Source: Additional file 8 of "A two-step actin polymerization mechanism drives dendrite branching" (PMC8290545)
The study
The authors film the branched dendrites of the PVD sensory neuron growing in living worms, and test what regulators of actin do in it, including UNC-34, the worm's Ena/VASP protein.

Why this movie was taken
It is part of a rescue experiment. The worm is an unc-34 null mutant in which full-length UNC-34 fused to GFP is expressed from a PVD promoter. It is meant to be compared with unc-34 null worms and with worms given UNC-34 lacking its EVH1 domain. One greyscale panel shows part of a developing dendrite in a third-larval-stage (L3) worm immobilised with levamisole. The signal is myristoylated GFP, which marks the neuron's membrane and so its shape; UNC-34:GFP is also green and may add to it. Frames are maximum projections of confocal z-stacks, taken every 90 s; the printed clock (min:s) runs from 00:00 to 30:00. Scale bar 5 µm. Yellow arrowheads are the authors' annotations.

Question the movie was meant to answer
How do the dendrite's shape and branches change over time when full-length UNC-34 is supplied to PVD in an unc-34 null worm?

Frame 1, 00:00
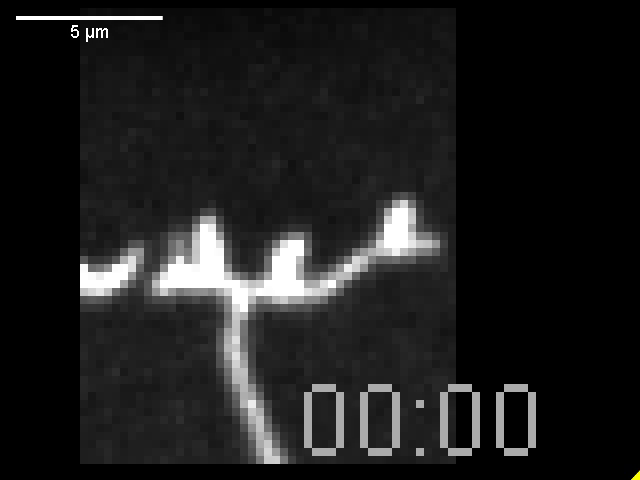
The PVD neuron is building part of a "menorah", one of the candelabra-shaped dendritic units that spread between epidermis and body-wall muscle to sense harsh touch. In PVD generally, secondary branches leave the primary dendrite at right angles, turn into tertiary branches along an epidermal guidance line, then send out quaternary branches. The dendritic receptor DMA-1 and its epidermal and muscle-derived ligands guide this growth and link it to actin assembly. Ena/VASP proteins such as UNC-34 promote filament elongation, and their EVH1 domain docks them onto partner proteins. The experiment asks whether full-length UNC-34, supplied only to PVD, can support branch dynamics in a worm otherwise lacking it.

Here a thin secondary stem has already split into a T, with a tertiary arm of about 3 µm on one side and a longer one, about 7 µm, on the other. Short, stout outgrowths about 2 µm tall rise from these arms and are probably young quaternary branches; a fainter one sits beside the tallest. They outshine the stem, suggesting more membrane or UNC-34:GFP there, though saturation hides the detail. The shorter arm ends just short of a separate process, probably the neighbouring menorah, a gap consistent with self-avoidance. One frame cannot tell which tips are growing.

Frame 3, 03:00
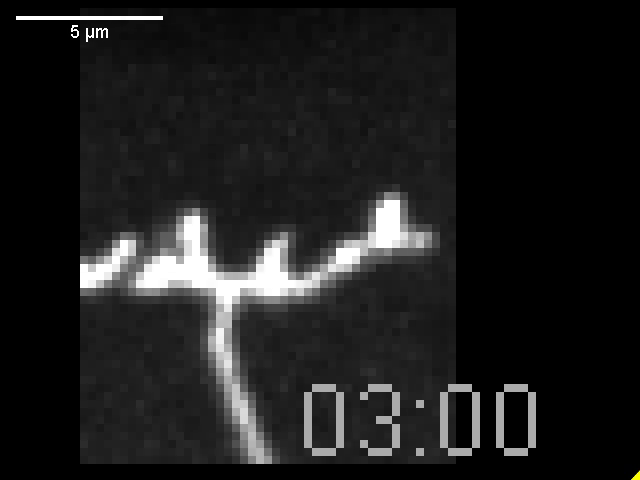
The young menorah keeps its overall plan, but its outgrowths are already being remodelled. Its clearest change is in the middle quaternary-like branch beside the T, which goes from blunt to a narrow, pointed tip and loses perhaps 0.2 µm of height. That is only about one pixel, so the narrowing is firmer than the shortening. Protrusions like this probably change shape as actin assembly at the tip competes with disassembly and membrane withdrawal.

Along the longer tertiary arm, the stretch before the far outgrowth brightens and then gathers into a short, thick patch. It could be membrane or UNC-34:GFP accumulating there, or an early branch site; no new branch projects from it yet.

The far outgrowth and the far arm end show no clear growth once the shared shift of the whole dendrite, probably the worm drifting, is discounted. Between the shorter arm and its neighbour, however, the dark gap has partly filled in, so the two processes are probably edging closer. In the wild type, tertiary branches of neighbouring menorahs grow until they touch and then retract (PMC6605669). Contact cannot be resolved here, and three minutes is too short to judge rescue.

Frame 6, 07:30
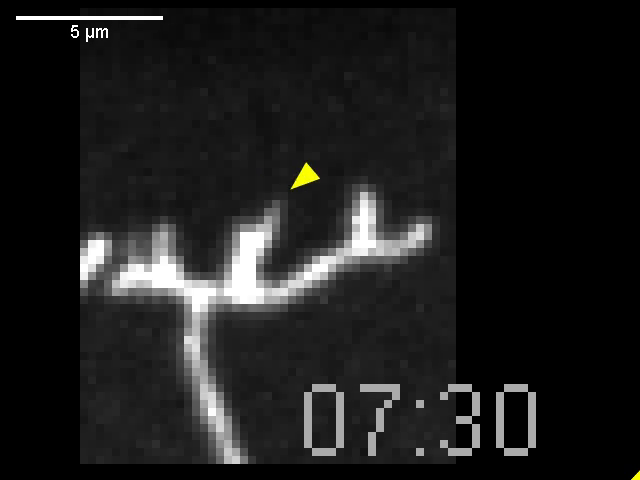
The dendrite now clearly extends its middle quaternary-like branch, the one the authors mark, so the narrowing at 03:00 was a brief fluctuation. The branch first thickens into a blunt column, then lengthens and sends a thin, fainter tip obliquely away from the T. It goes from about 1.8 to 3.1 µm, roughly 0.3 µm per minute. Net actin assembly probably pushes out this slender tip while membrane fills the thicker base; actin itself is not labelled.

The far tertiary end follows the same sequence: it swells into a thick, bright lobe at 04:30, sends out a thin, upturned tip at 06:00, and has lost the lobe by 07:30, gaining about 0.7 µm. The far outgrowth thins, with at most a slight gain in height. The branch on the shorter arm instead thins, dims and loses about 0.4 µm, so growth is controlled locally, branch by branch. The thick patch on the longer arm swells, then flattens without branching, favouring transient accumulation.

The shorter arm and its neighbour come closest at 06:00, when the gap is barely resolved, and the gap reopens by 07:30. This looks like the approach and separation of self-avoidance, though contact is unproven.

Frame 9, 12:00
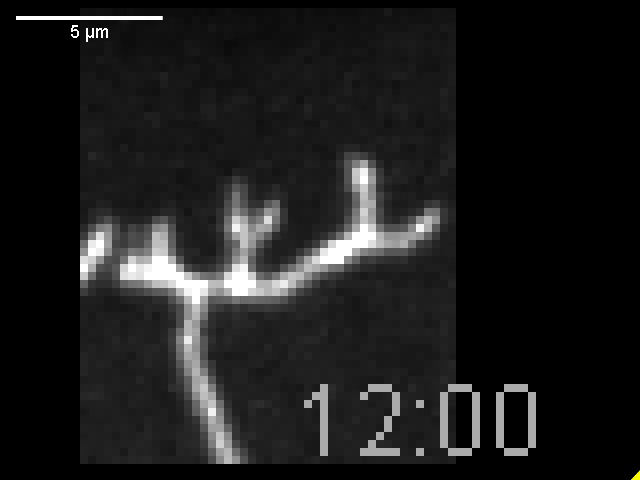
The dendrite turns its middle quaternary-like branch into a fork, opening a second growth site while the first tip stalls. The shoulder left behind by the oblique tip becomes a bud by 09:00, then shoots out about 1 µm as a thin, faint process by 10:30 and holds there, about 3.5 µm from the arm. The oblique tip stays near 3 µm and the stalk below the fork narrows, so the neuron may be drawing membrane from the thick column into the new prong. A local burst of actin assembly is the likely driver, but actin is not seen.

The far outgrowth also elongates, from about 2.2 to 2.9 µm, mostly by 10:30, while becoming slender. The branch on the shorter arm barely changes, but that arm's end draws back by roughly 0.5 µm. It does so just after nearly meeting its neighbour, as self-avoidance would predict. In PVD, tertiary self-avoidance needs UNC-34, and supplying UNC-34 to PVD alone restores it (PMC6605669), so this withdrawal may be one job of the rescued protein; one event cannot show that.

The thick patch on the longer arm re-forms at 10:30, then spreads toward the far outgrowth without branching. This suggests moving or recurring membrane or UNC-34:GFP rather than a branch bud.

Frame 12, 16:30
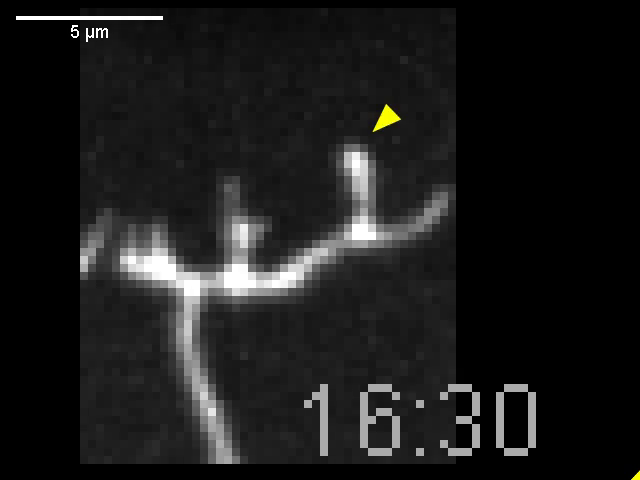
The dendrite now withdraws one prong of its fork while keeping the other, so branching here is reversible. The oblique prong starts shortening by 13:30 and is a stub by 16:30, having lost about 0.7 µm. The newer, straight prong stays near 3.5 µm, thin and faint. As the stub shrinks, the stalk beside it brightens, so retracted membrane probably pools there. Withdrawal could come from actin disassembly or from myosin pulling on newly built actin, as PVD self-avoidance requires (PMC6605669); neither is labelled.

At 15:00 the tips of the far outgrowth and the far tertiary end both swell into bright bulbs. The tertiary end then thins, having extended at least 0.7 µm since 12:00, and curves up to the edge of the field, where its true tip may be lost. The far outgrowth, newly marked by the authors, stays swollen and gains almost no length. The branch on the shorter arm starts to withdraw, losing about 0.4 µm by 16:30, while a fainter upright process beside it, at the arm's outer end, holds its height.

The thick patch near the far outgrowth fades while signal gathers closer to the middle branch. This supports redistribution along the arm, though at 15:00 both sites are bright, so it need not be one travelling packet.

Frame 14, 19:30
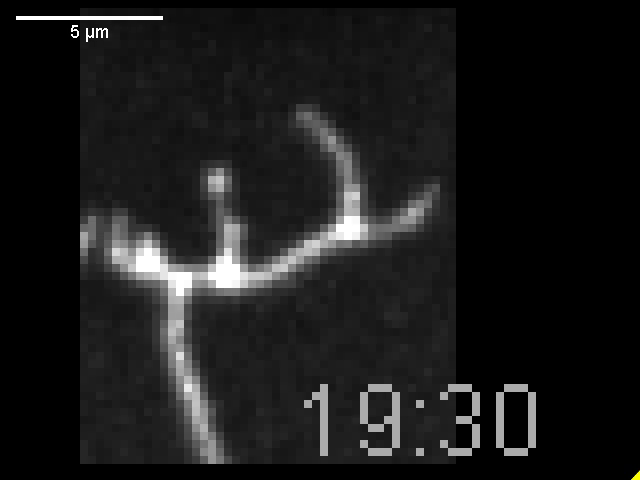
The dendrite's far outgrowth, stalled near 2.9 µm since 10:30, now makes the fastest extension so far. It gains about 1.4 µm along its curve by 18:00, nearly 1 µm per minute, then slows, reaching about 4.6 µm by 19:30. As its swollen tip gives way to a thin, fading process, membrane stored there probably spreads into the new length while actin assembly pushes the tip. The tip bends toward the middle branch but stays well clear of it, so it is steered rather than simply advancing along its old axis.

The middle branch goes the other way at its oblique stub, which shrinks into a mere shoulder. The bright stretch of tertiary arm next to it empties as the stalk base thickens at 18:00. The stalk then thins and the straight prong gains a bulb-like tip with little elongation, consistent with membrane or UNC-34:GFP moving arm to stalk to tip.

The branch on the shorter arm keeps withdrawing, losing about another 0.3 µm. It now stands lower than the fainter process beside it, so the arm appears to turn up at its outer end into a quaternary-like branch. PVD tertiary tips often turn this way after self-avoidance (PMC6605669).

The far tertiary end, its tip now in view, has paused.

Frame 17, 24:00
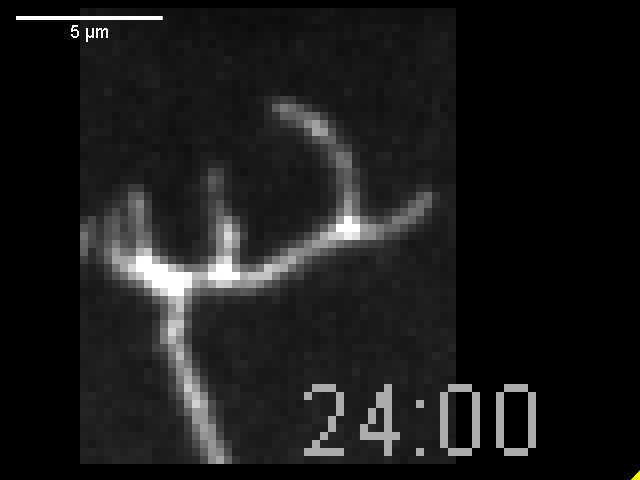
The dendrite now starts growth at a site that had been shrinking: the branch on the shorter arm. It first fills into a thick, very bright column at 21:00, then sends out a thin, fainter process by 22:30. It gains about 1.5 µm, then holds to 24:00. The middle branch and far outgrowth also thickened before extending, so membrane, perhaps with UNC-34:GFP, probably gathers before actin assembly pushes out a slender tip. Afterwards the signal sits at the branch base and by 24:00 spreads along the arm to the T, perhaps flowing back or arriving from the stem.

Tip swelling does not guarantee lasting growth. The middle branch's straight prong loses its bulb, stretches about 0.4 µm at 21:00, then falls back to near its earlier length, thin and faint. A bright spot at the far tertiary end comes and goes without extension.

The far outgrowth pauses, then gains about 0.8 µm, mostly after 22:30, still curving toward the middle branch.

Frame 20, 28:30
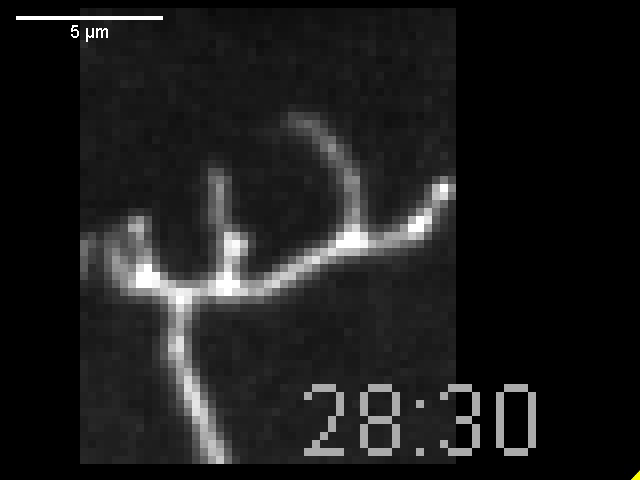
The dendrite restarts growth at the far tertiary end while its quaternary-like branches mostly stall or withdraw, so the site of growth has shifted again. The far end's tip brightens at 25:30, then extends about 0.7 µm or more by 27:00 and turns upward. By 28:30 it reaches the field edge, where its true tip may be lost, and a bead forms at its bend. An earlier bright spot there produced no extension, so local filling may permit growth without being enough for it.

The middle branch makes the same point. As the arm beside the T loses its signal, the stalk fills into a thick column at 25:30, consistent with membrane or UNC-34:GFP moving through the junction. Yet the straight prong gains at most 0.3 µm, while the old shoulder of the oblique prong rounds up into a knob, visible from 27:00, that sends out no tip.

The shorter arm's branch gives back roughly 0.5 µm, and the far outgrowth fades and perhaps shortens slightly. Retraction like this could reflect actin disassembly or myosin-driven pulling; the membrane signal cannot tell them apart.

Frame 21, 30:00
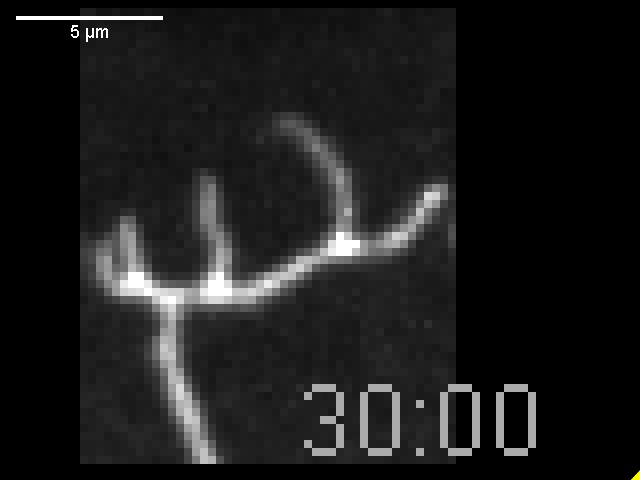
The dendrite smooths out its old fork site: the middle branch absorbs the knob, leaving one continuous process. The knob lasted about 3 minutes, so it may have been a remnant of the oblique prong or a brief swelling that failed to make a new one. Membrane, perhaps with UNC-34:GFP, probably drained into the shaft and base, because the saturated patch at the base widens and the straight prong fills slightly. The prong gains no clear length, so supply again does not ensure extension.

The far tertiary end also pauses once drift is discounted. Its tip is now in view and its bead has spread along the bend. The far outgrowth keeps its length, while the shorter arm's branch regains at most about one pixel and stands beside the upturned process at that arm's outer end.

Over 30 minutes, this unc-34 null neuron supplied with UNC-34:GFP roughly doubled its middle branch and more than doubled its far outgrowth, yet made and eliminated a side prong. Its early stout outgrowths have become thin branches. Growth and pruning thus coexist here; whether UNC-34 restores them depends on comparison with null and EVH1-deleted worms.

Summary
The PVD neuron builds its menorah by trial and error: branches extend, pause and withdraw independently while the T-shaped scaffold persists. In PVD generally, the receptor DMA-1 drives such stochastic growth and its skin and muscle-derived ligands stabilise chosen branches (PMC13246438). Actin is not labelled here, so its role is inferred.

At 00:00 stout, quaternary-like outgrowths about 2 µm tall stand on the tertiary arms. By 07:30 the middle branch has sent out an oblique tip, and by 10:30 a second, straight prong. The oblique prong is a stub by 16:30; a knob re-forms at its site at 27:00 and is gone by 30:00. The far outgrowth elongates to about 2.9 µm by 10:30, surges from 16:30 to 19:30, and ends curved and above 5 µm. The shorter arm's branch shrinks to 19:30, regrows by 22:30, then partly withdraws, ending near its starting length. That arm's end nearly meets its neighbour at 06:00, draws back about 0.5 µm by 12:00, and ends turned up into a faint upright process. The far tertiary end lengthens from about 1.3 to 4 µm in bouts. Thick signal often precedes thin extensions, suggesting local membrane or UNC-34:GFP supply, which does not guarantee growth.

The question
With full-length UNC-34 supplied to PVD, the unc-34 null dendrite keeps its overall plan while its branches stay dynamic and some gain length. The middle branch roughly doubles, to about 4 µm, and the far outgrowth more than doubles (00:00, 07:30, 16:30, 24:00, 30:00). Growth outweighs loss, although one side prong is eliminated (10:30 to 30:00) and the shorter arm's branch gains nothing lasting.

The authors' other movies give the comparison. In their unc-34 null clip, branch tips carry rounded lobes for about 6 to 8 minutes at a time, and in the EVH1-deleted rescue for about 4 to 12 minutes; they mark these as swellings that fail to make filopodia. Here, once outgrowths are underway, tip bulbs last about 3 minutes or less, and several give way to thin extensions (far tertiary end, 04:30 to 07:30; far outgrowth, 15:00 to 18:00). Their wild-type clip also shows swellings at pausing tips before thin growth. This favours rescue of the step from swelling to slender tip. It is one clip per genotype, of different branches and with saturated signal, so the strength of rescue still needs rates and swelling lifetimes from many animals.

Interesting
1. Branches thicken before thin tips extend (far tertiary end, 04:30 to 06:00; middle branch, 07:30; far outgrowth, 15:00 to 18:00; shorter arm, 21:00 to 22:30). Local stores of membrane or UNC-34 may prime growth. In the authors' two-label movie UNC-34:GFP gathers at growing tips and before new branches, yet wild-type swellings appear with the membrane marker alone. I am moderately sure of the sequence, less of the cause, since filling sometimes fails. Membrane, UNC-34 and actin in separate colours would show which arrives first.

2. The shorter arm nearly meets its neighbour, then withdraws and ends turned upward (00:00 to 12:00, then to 30:00). This resembles self-avoidance, which in PVD needs UNC-34, restored by supplying it to PVD, and also needs myosin (PMC6605669). The approach and withdrawal are clear; contact and cause are not. Counting overlaps and retractions in null, EVH1-deleted and rescued worms would test it.

3. The middle branch makes two prongs but keeps the straight, later one. Prongs may compete for shared material, or guidance cues may stabilise only one. The loss is clear; competition is a guess from one case. Laser-cutting one prong in many forks would test whether the other then grows or survives.

4. The far outgrowth bends toward the middle branch instead of growing straight (18:00 to 30:00). It may follow a local substrate or lack a strong straightening cue. A similarly hooked branch appears in the authors' UNC-34:GFP localisation movie, so it need not be special to this rescue. Imaging it with labelled muscle, epidermal ligand or DMA-1 would help.

